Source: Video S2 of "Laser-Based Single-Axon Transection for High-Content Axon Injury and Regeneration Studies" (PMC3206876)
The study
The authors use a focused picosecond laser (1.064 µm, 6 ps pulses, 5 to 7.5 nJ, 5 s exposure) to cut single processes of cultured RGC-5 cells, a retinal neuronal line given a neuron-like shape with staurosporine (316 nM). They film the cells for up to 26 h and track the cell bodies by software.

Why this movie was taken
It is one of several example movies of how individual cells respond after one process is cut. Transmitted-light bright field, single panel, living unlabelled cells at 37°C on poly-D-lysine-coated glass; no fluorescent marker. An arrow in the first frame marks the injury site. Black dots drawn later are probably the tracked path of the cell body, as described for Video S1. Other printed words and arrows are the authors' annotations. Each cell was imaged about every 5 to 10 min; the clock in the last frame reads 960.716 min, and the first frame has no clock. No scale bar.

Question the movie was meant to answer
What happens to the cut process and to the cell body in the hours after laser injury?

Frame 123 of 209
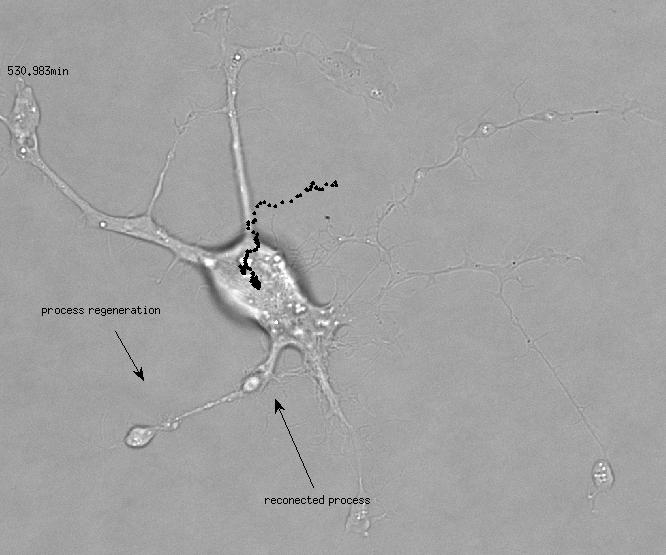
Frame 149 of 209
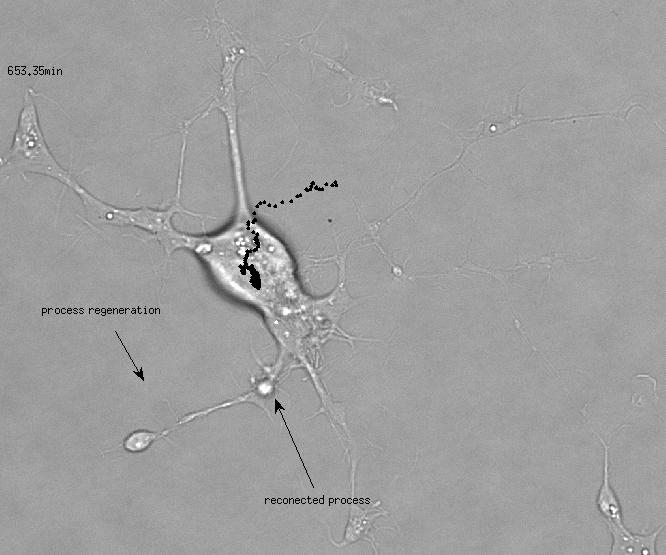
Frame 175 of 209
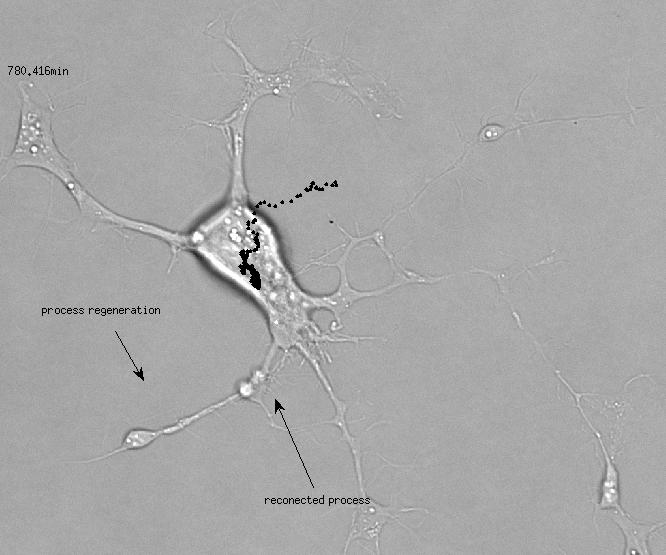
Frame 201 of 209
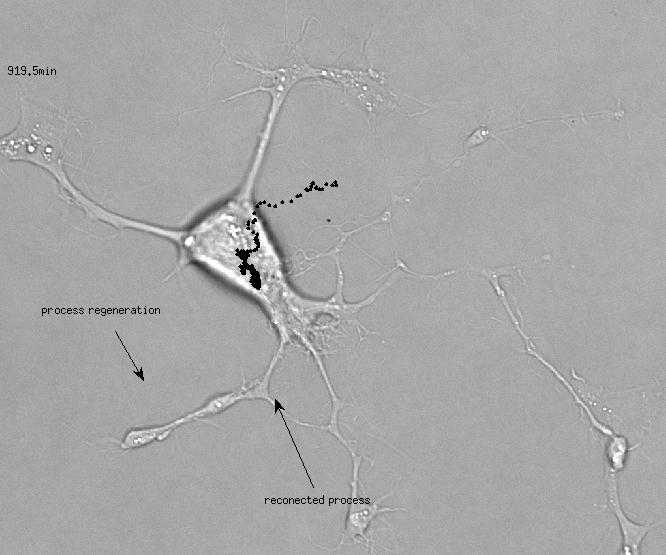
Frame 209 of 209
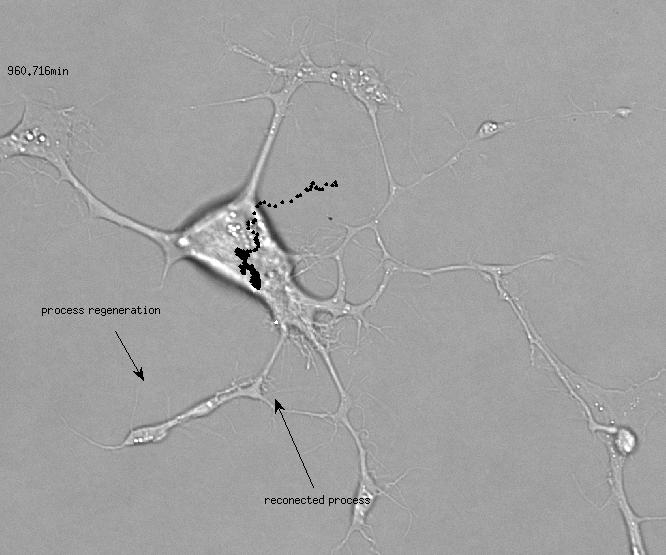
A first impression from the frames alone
The refractile core of the severed segment leaves the join and travels outward along the shaft. A compact refractile body sat at the bend beside the stalk for hours and was joined by a second body on its soma side. Then, from about 780 to 960 min, the core moved outward and stretched into a spindle while the bend stayed in place. Separation of the contents from a fixed bend is hard to explain by towing the whole strand and fits resupply through shared cytoplasm. Fusion of a severed process is known in invertebrates, but would be unusual in a mammalian cell line.

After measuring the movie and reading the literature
Lump and shaft move outward in rejoined process
In one laser-cut cell process that touched its cell again, a bright lump moved outward and flattened, but late in the movie the shaft ahead of it moved too, so the movement does not show that the process and the cell share cytoplasm again.

What is missing comes first. Whether this process shares cytoplasm with its cell again cannot be tested here: there is no marker and no electron microscopy. None of the four other movies contains a rejoined process. Everything below is one segment of one cell.

The lasered process is left as a beaded strand with two swellings. The inner one, the core, is not delivered by the cell: it is there at f12 with its own cut-side tail and can be followed by eye until the lamella and a stalk meet it. The first reader's movement is real. The core moves about 55 px outward in f150-208 while the outer swelling stays put; a smaller body merges with it at about f188-194, and it becomes a spindle.

Two details fail. The bend is not fixed throughout: web and side branch lie on the outer side of the core at f154-165 and on its soma side by f178, and only then stay roughly still. And late in the movie the shaft is not still. In f187-198, three of three windows ahead of the core (s=95, 105, 115) move outward at 1.3-1.8 px/frame, and over f187-208 speed falls to about zero at the outer swelling. A volume proxy shifts from core to shaft without a net gain. This fits shortening or bulk movement of the inner part toward a stationary outer end, close to the towing that the first reader thought unlikely. The cause is inferred.

Several measurements limit this. The first step, f160-176, carries the core over a shaft that is still at s=60-110. One narrow window railed, two late ones have wide intervals, and a shuffled-frame null excludes chance at s=95 but not at s=105. The volume proxy rises before the movement, which resupply could also give, though web and halo contaminate it.

In one non-lasered process of the same cell, a swelling also travels and changes between round and spindle. Its main movement is inward, its isolation is not proven early on, and my velocity test there failed. It shows that moving, reshaping swellings occur without a laser cut and rejoining; it does not show the same mechanism.

The paper reports reconnection and arrested degeneration, but not this movement (Figs 1, 2, 3, 6, 7; File S1). The nearest mechanism paper opened is a review of bulk motion and contraction in axons. What remains new is a description of one case. Fusion and an incomplete cut stay open.

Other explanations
(a) Membrane fusion with cytoplasmic resupply, about 15%. For: stalk and segment look continuous and the segment persists to 960 min; the volume proxy rises before f187; the first core step occurs over a still shaft. Against: the core is the segment's own; no gain during the movement; no marker. Persistence is not diagnostic, as the non-lasered detached process also persists.
(b) The cut was never complete and a thread kept continuity, about 20%, overlapping with the others. For: a long tail is present by f38. Against: a gap appears at f12-24, though focus is poor.
(c) Adhesion without fusion, with lamella and side branch moving the web past the core: compatible with the best explanation; the web does change sides.
(d) Transport or squeezing of the core along a still shaft: fits f160-176, not f187-198.
(e) Drift or focus artefact, under 5%: the outer swelling is stationary.

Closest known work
Nearest: PMC3206876 (source, opened): same movie, reports reconnection. Left as new: only the description, in 1 segment, of the core and inner shaft moving outward after contact.
PMC6275320 (opened): review of graded bulk motion and contraction along axons. Same kind of motion; intact neurites, not a cut and rejoined one.
PMC7484768 (opened): a 2020 protocol stating no evidence of spontaneous axonal fusion in mammals, PEG-induced fusion known.
PMC7382949 (opened): photoconversion test in zebrafish, 0 of 7 axons resealed; the kind of marker test missing here.
PMC4742801 (opened): laser-induced hemifusion of axon to soma; induced.
PMC4684327 (opened, no matching passages; search opening): RGC-5 may be 661W cells.
PMC7255867 and PMC4805541 (not opened, search openings only): worm axonal fusion; outward actin waves in neurites.

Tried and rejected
Drift as cause: rejected. Core delivered from the soma: rejected by following it by eye. A still shaft with a core running through it: rejected for f187-198 only; it fits f160-176. Net growth during the movement: not found with a noisy proxy. Velocity of the non-lasered strand: failed or uninformative. Shuffled-frame null: passes at s=95, not at s=105, unusable at s=85. Lower-right detached process as a control: unusable, another cell contacts it from about f143. S1, S3, S4, S5 as replicates: no rejoined process. Nine literature searches found no paper on this exact movement, which is limited evidence.

